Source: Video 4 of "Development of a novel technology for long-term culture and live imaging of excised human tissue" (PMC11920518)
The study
The authors keep pieces of unfixed human abdominal skin with subcutaneous fat in culture, infusing medium through microneedles, and film them with a confocal laser microscope using fluorescent probes and autofluorescence.

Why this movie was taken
It is part of a set filming different skin structures; this one is adipocytes and surrounding capillary vessels in the subcutaneous tissue. No drug or other treatment is stated. The caption gives blue, nuclei; green, cell membrane plus autofluorescence of elastin (high intensity) and collagen (low intensity) fibres; red, microtubules. The colours are unsure: fibre-like structures look blue in the frames, as in the colour key of another video (Video 3). Single panel. Clock top left in hh:mm, from 00:00 to 01:20; about 9 distinct frames. Scale bar 50 µm.

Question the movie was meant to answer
What can be seen of the adipocytes and the capillaries around them in living excised tissue, and does anything change over time?

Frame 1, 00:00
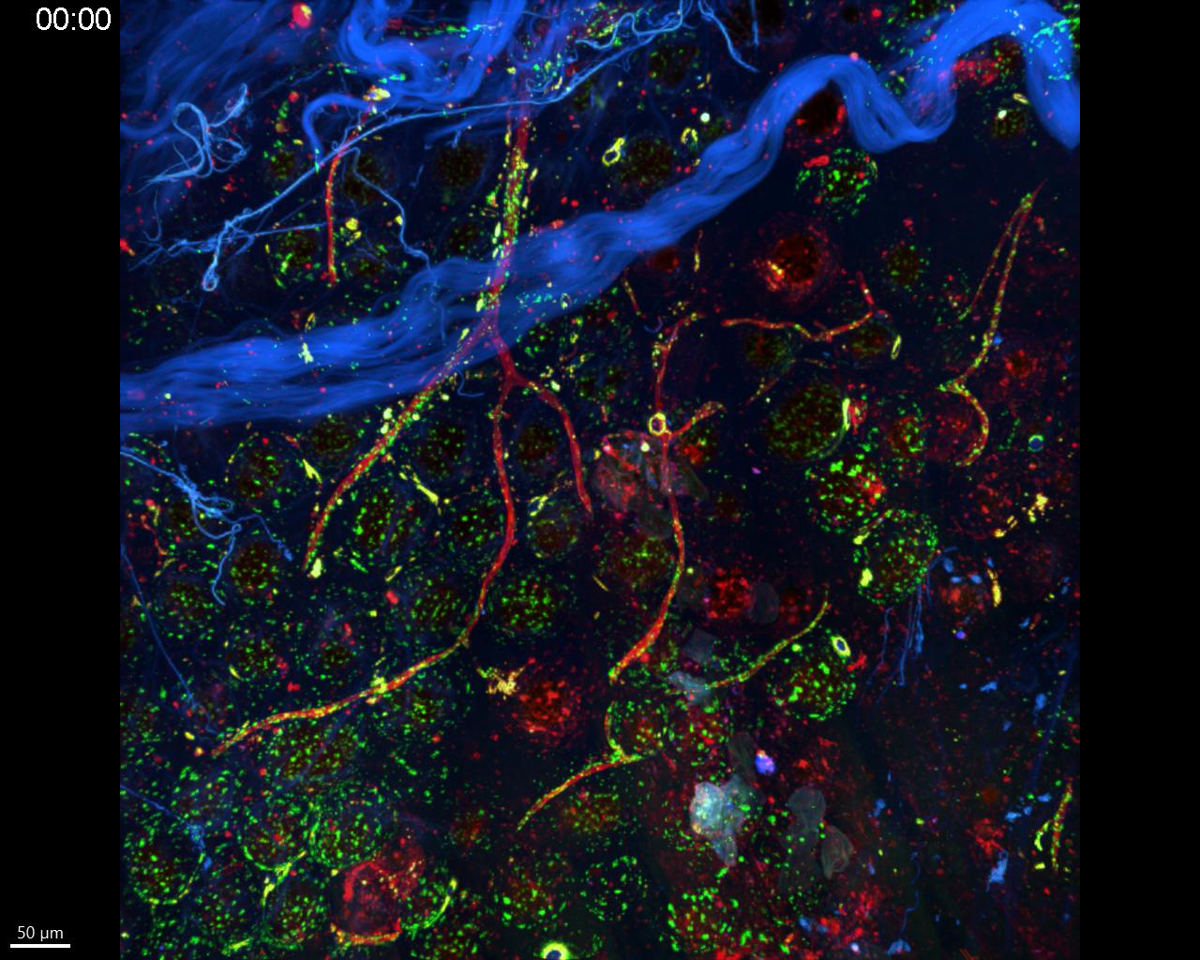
This is living human subcutaneous fat, where adipocytes sit among capillaries and the connective tissue that holds the lobule together. A mature white adipocyte is mostly one lipid droplet, with its cytoplasm and nucleus pressed into a thin rim. That fits the rounded profiles here, roughly 60 to 70 µm across, with bright puncta scattered over their faces and edges, as expected if the thin cytoplasm over each droplet is seen in a projected depth. In the body, capillaries bring these cells fatty acids, glucose, oxygen and hormones, and carry away the fatty acids released by lipolysis. Here a vessel about 10 µm wide passes a thick collagen bundle and forks repeatedly, sending branches between the adipocytes. Its wall carries the probable microtubule signal along its length, studded with puncta and elongated bodies that could be endothelial or perivascular cells. The bundle's waviness suggests slack collagen, and the thin, curling fibres are probably elastin.

Excision has cut off blood flow, so the cells depend on infused medium, and the movie asks whether this architecture stays stable. At the start, the vessels keep continuous stretches and most adipocytes keep round outlines. A few show strong probe signal, perhaps from damage or uneven uptake. The puncta could be organelles or internalised membrane dye; one frame cannot decide this or prove viability.

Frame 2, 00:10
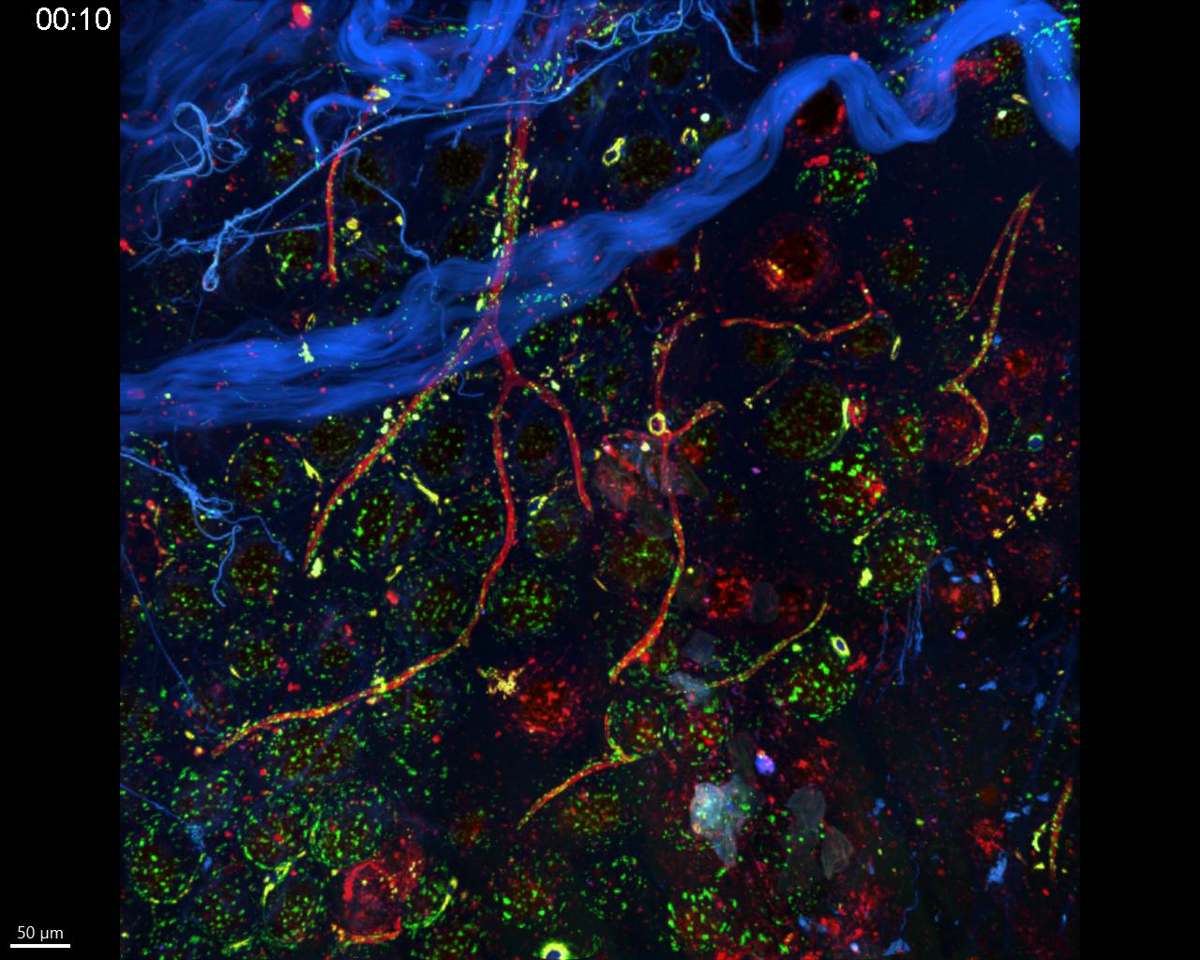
The fat lobule holds its structure over these ten minutes. The capillaries keep the same forks, calibre and continuous probable-microtubule signal, with no visible sprouting, retraction or breakage, and the elongated bodies along their walls stay put, as expected of anchored endothelial or perivascular cells. Adipocytes keep their size and spacing, consistent with lipid turnover being too slow to change a droplet of this size so quickly. The few strongly stained cells have not visibly swollen, and their signal has not spread to neighbours, so there is no sign of rapidly spreading damage.

The fine puncta over the adipocytes keep the same arrangement cell by cell and are only slightly dimmer. Freely transported cargo would have been reshuffled in ten minutes, so most puncta are probably anchored: membrane patches, or organelles held against the droplet. Other work finds small droplets at the surface of human adipocytes, with mitochondria and lysosomes beside them (PMC7595579). One thing does change: bright granules have gathered into a cluster about 8 µm across at the end of a slender capillary, where only scattered ones lay along the vessel before. This may be a granular cell crawling along it, or unrelated bodies. Structural stability alone does not prove the cells are metabolically active.

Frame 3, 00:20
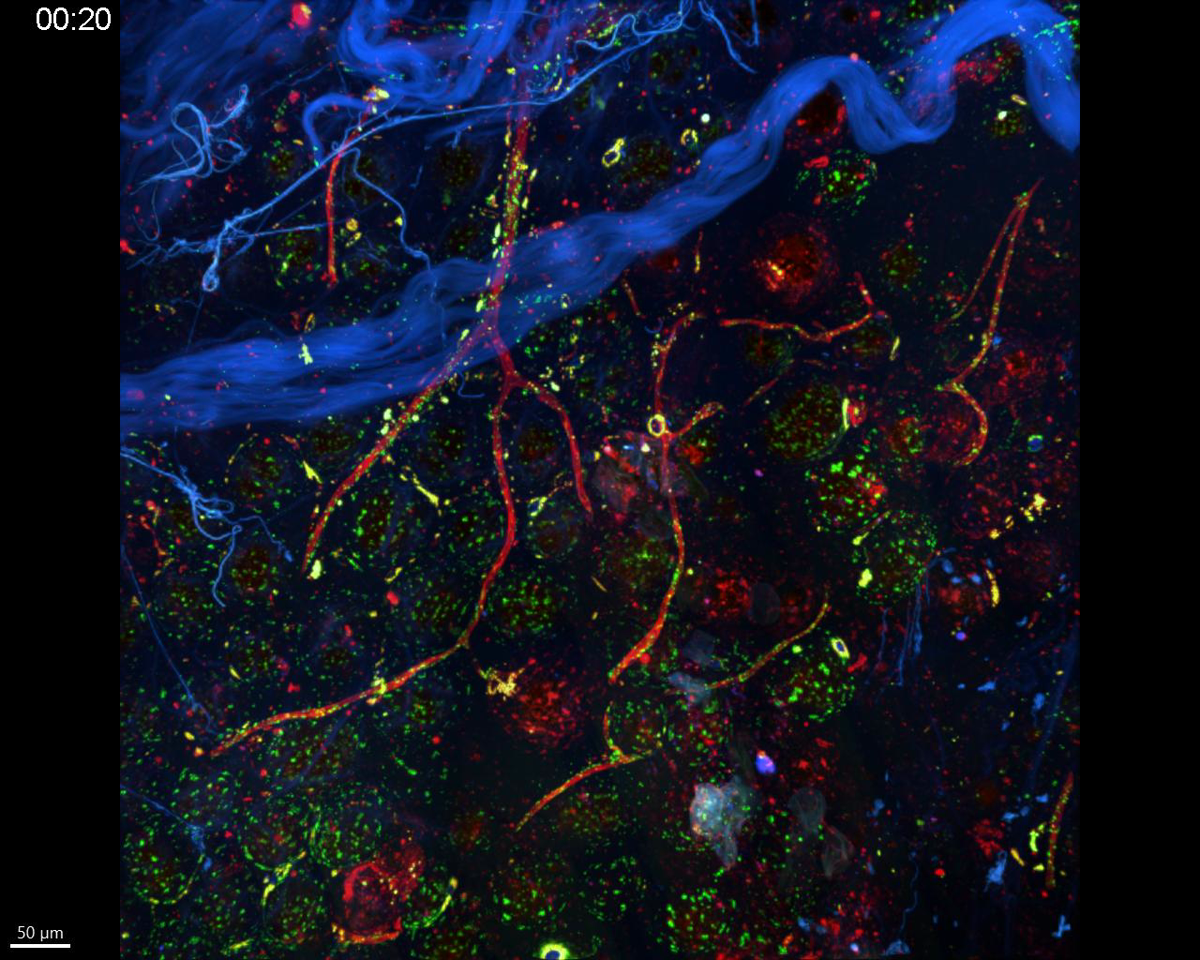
The fat lobule is still structurally stable at twenty minutes, and the cells along its vessels are staying put. A ring-outlined body about 15 µm across keeps its place at a capillary branch point, as do the elongated bodies beside the feeding vessel. In lymph nodes, crawling T cells average more than 10 µm a minute (PMC4865483), so these are unlikely to be actively migrating immune cells. The ring could be a rounded perivascular cell or a small vessel seen end-on.

The adipocytes keep their outlines and the same pattern of puncta, but many puncta have dimmed, by 20 to 30% in contrast since the start in several cells near the feeding vessel. Fading in place fits bleaching, probe loss or a slight depth shift better than transport. The granule cluster at the end of the slender capillary has gone, within ten minutes, as a mobile cell or loose body would. A short capillary near the tissue edge looks longer and a bright body beside it stands out, while diffuse microtubule-channel haze elsewhere toward that edge has fallen by about half. A slightly different imaged depth would explain these edge changes better than vessel growth. The strongly stained adipocytes still have not spread their signal to their neighbours.

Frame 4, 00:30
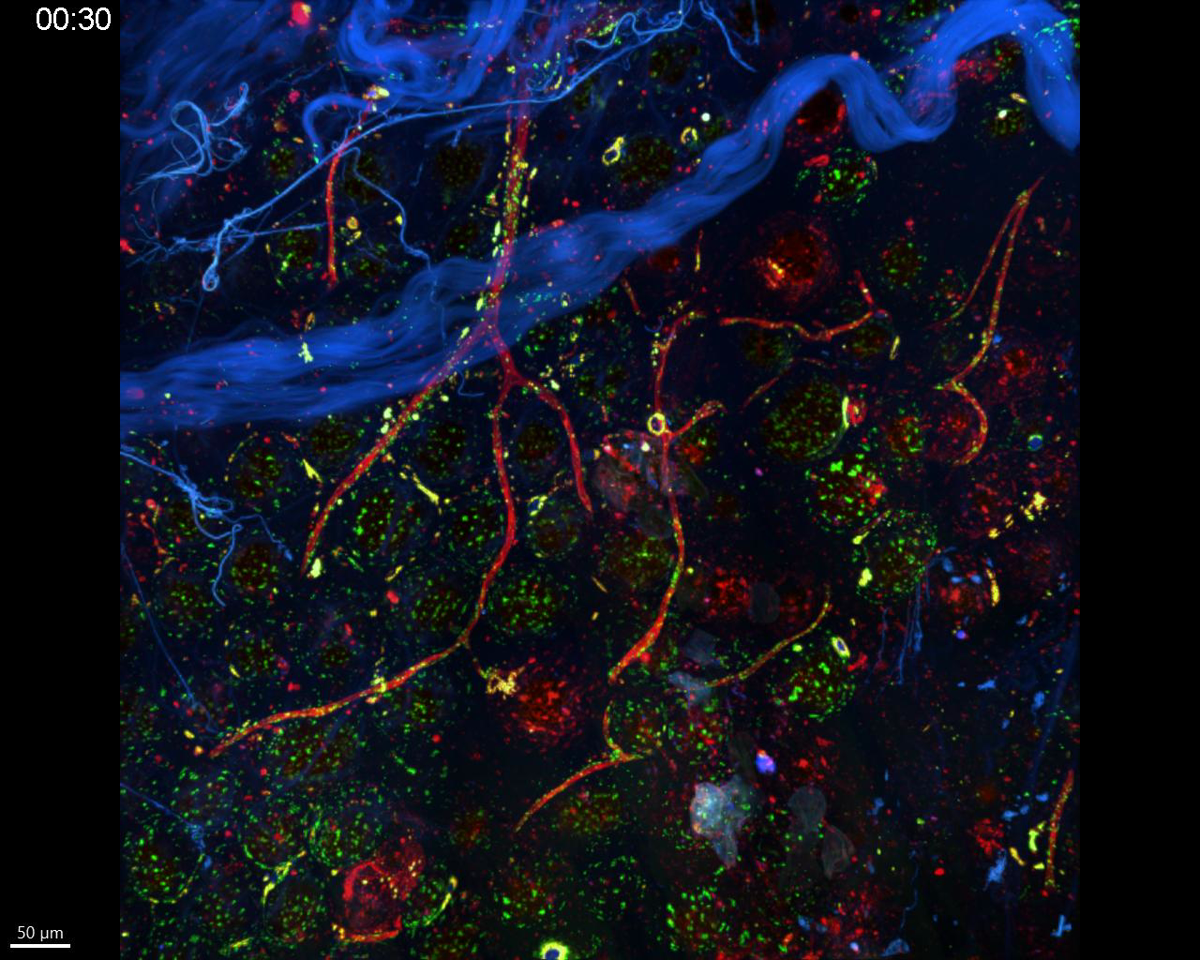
The lobule's framework is unchanged at thirty minutes, and the adipocytes' puncta have kept their places too. The clearest case is an adipocyte with a small ring-outlined body on its rim: its larger puncta hold the same grouping, and that body and a bright spot beside it have not moved. This weakens the case for transport inside the thin cytoplasmic rim. Many puncta are a few micrometres long, too large for single endocytic vesicles, so they are more likely clustered vesicles, lysosomes or other organelles anchored against the droplet. A side branch of the main capillary tree now shows as a faint line reaching a bright, branched body beside a strongly stained adipocyte. It has become visible over the last twenty minutes, probably because an existing vessel is coming into the imaged depth.

The ring-outlined body has probable nuclear signal inside a membrane-like outline. It could be a stromal or immune cell resting on the adipocyte, or the adipocyte's own nucleus pressed into its rim. The strongly stained adipocytes remain confined and unswollen, with no sign that damage is spreading.

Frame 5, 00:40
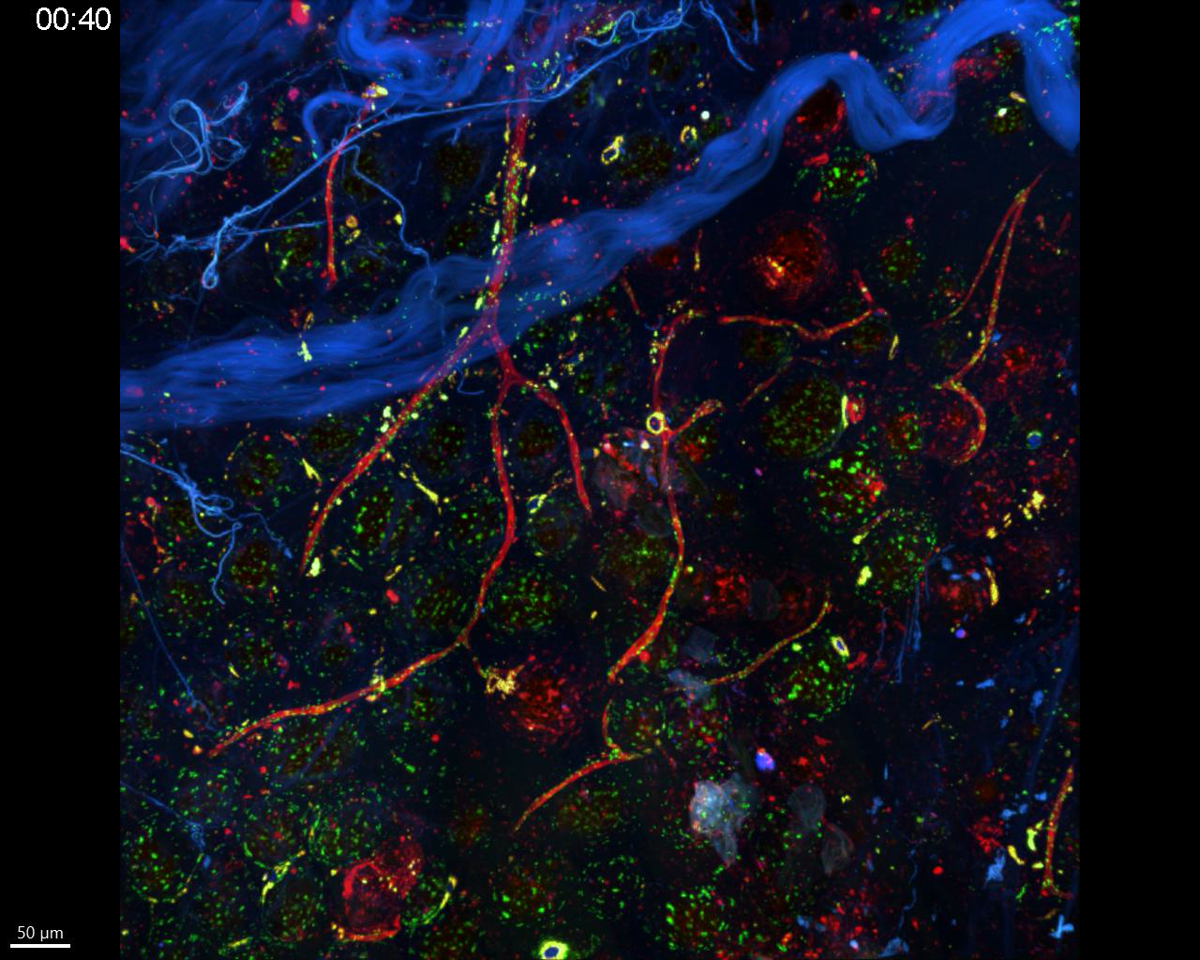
The capillary network and fat lobule stay in place through forty minutes, and the fine puncta over adipocytes and in the feeding vessel's wall keep their pattern while slowly dimming. The wall's probable-microtubule signal has not dimmed, so the vessels now look smoother without any visible loss of cells. The tapered ends of the main capillary branches have neither advanced nor pulled back, so they are probably places where vessels leave the imaged depth rather than growing or retracting tips. The ring-outlined body at the branch point also stays put, consistent with an anchored perivascular cell, though a vessel seen end-on still fits.

The short capillary near the tissue edge now ends in a fork, probably an existing branch coming into the imaged depth, because bodies near that edge have shifted about 2 µm relative to the lobule's centre since the start. A bright granular body about 5 µm across has appeared between adipocytes, beside pale folded sheets where there was none at thirty minutes. It could be a small motile cell or loose debris. Beyond the collagen bundle, a small round cell has gained nearly 70% in probable nuclear signal while its microtubule-channel signal is unchanged, perhaps because dye is still entering it. The strongly stained adipocytes keep their boundaries, with no visible rupture or spread to neighbours.

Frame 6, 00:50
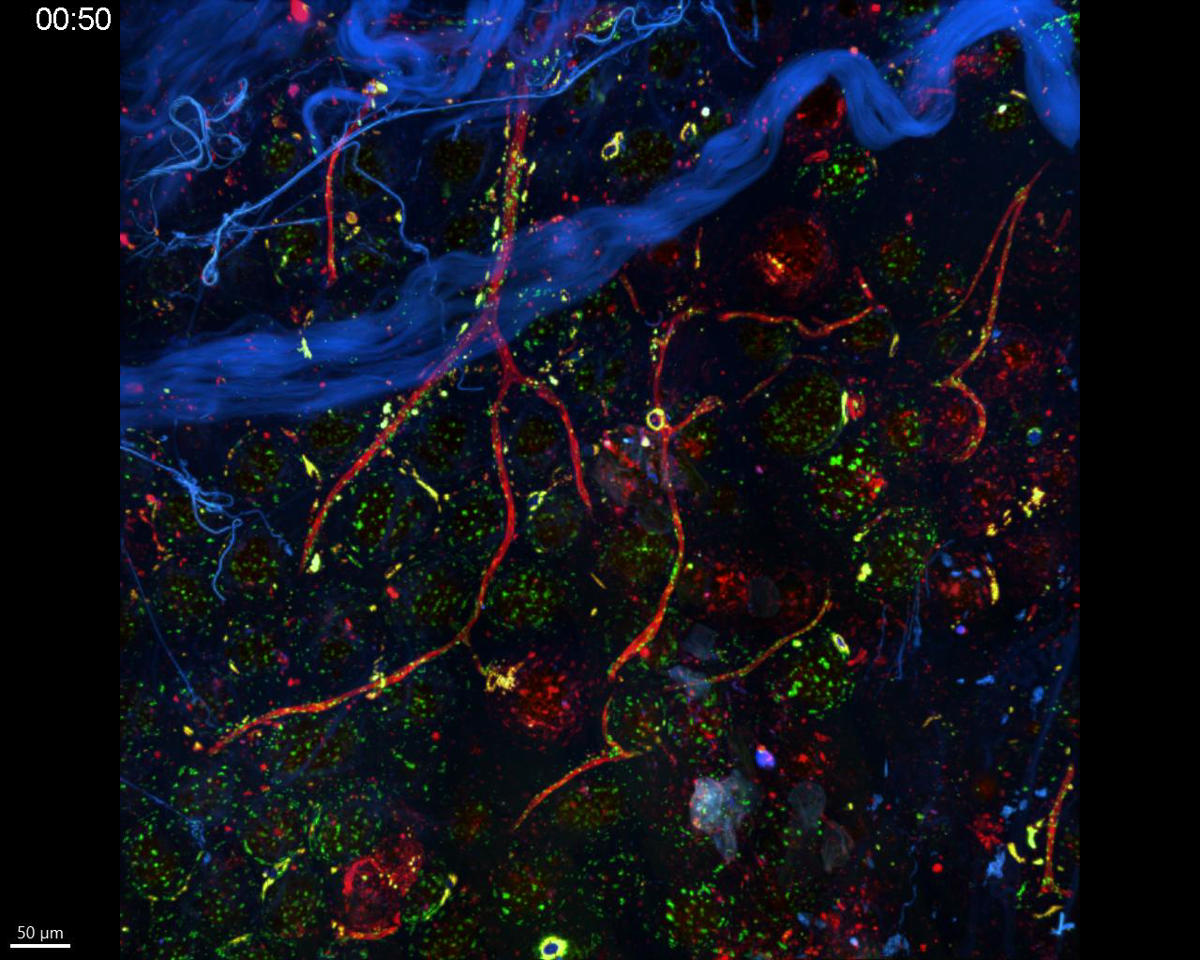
The fat lobule stays structurally intact at fifty minutes, but all of it has shifted together by about 3 µm, upstream along the feeding vessel. The vessel fork, a looped elastin fibre and the ring-outlined body at the branch point move the same way, so that body has not crawled along the capillary. The tissue may be relaxing, swelling slightly or drifting on the stage; with no blood flow visible, there is no reason to invoke vessel contraction.

Against this shared shift, the small granular body between adipocytes has moved about 10 µm on its own, roughly 1 µm a minute. That fits a slowly crawling cell, though loose debris carried by fluid could do the same. The slender capillary and a short curved piece over the rim of a large adipocyte, both present from the start, now nearly join, probably because more of one existing vessel lies within the imaged depth. Below the fork of the edge capillary, part of another outline has appeared in the same way. Puncta along the feeding vessel and over adipocytes keep their pattern through the shift, so organelle transport is not visible. The larger wall-associated bodies keep their spacing, and the strongly stained adipocytes remain bounded.

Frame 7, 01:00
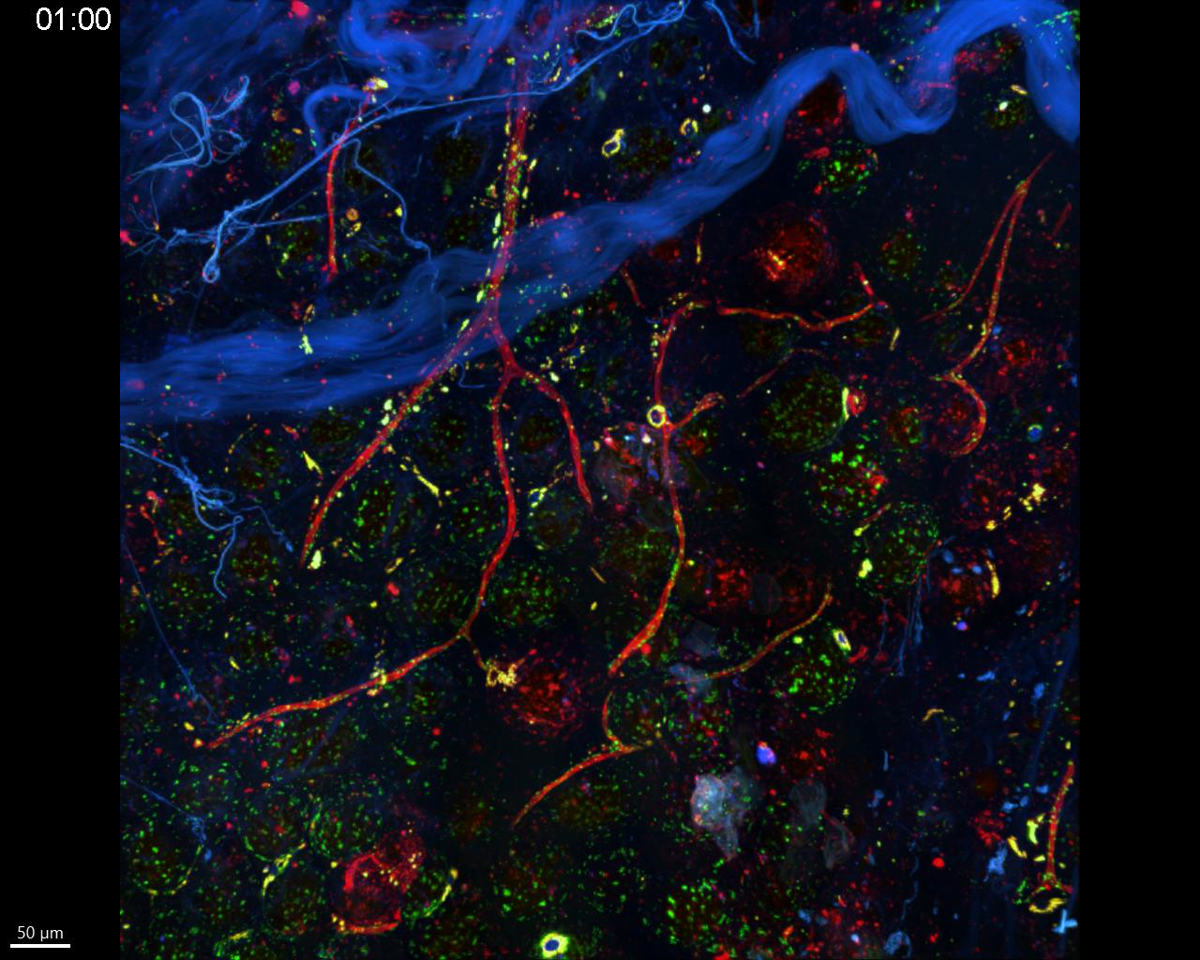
The fat lobule holds its architecture at one hour, while it shifts another 3 µm or so upstream along the feeding vessel. The main forks, neighbouring adipocytes, wall-associated bodies and the looped elastin fibre beyond the collagen bundle move together and keep their spacing, so none of these cells is visibly migrating. Bodies near the tissue edge move slightly further than the centre. Stage drift could carry the whole piece, but the extra movement at the edge suggests some slow relaxation or deformation of the excised tissue as well.

The small granular body between adipocytes moves about 9 µm more, again independently of its surroundings. Below the fork of the edge capillary, the incomplete outline now closes into an elongated ring about 25 µm long. This is probably a cell border or vessel bend coming further into the imaged depth; in human fat explants, capillary outgrowth is measured after days (PMC9116416). The faint link between the slender capillary and its continuation over the large adipocyte persists, consistent with an existing vessel. Adipocyte puncta keep their pattern, so this interval gives no sign of transport.

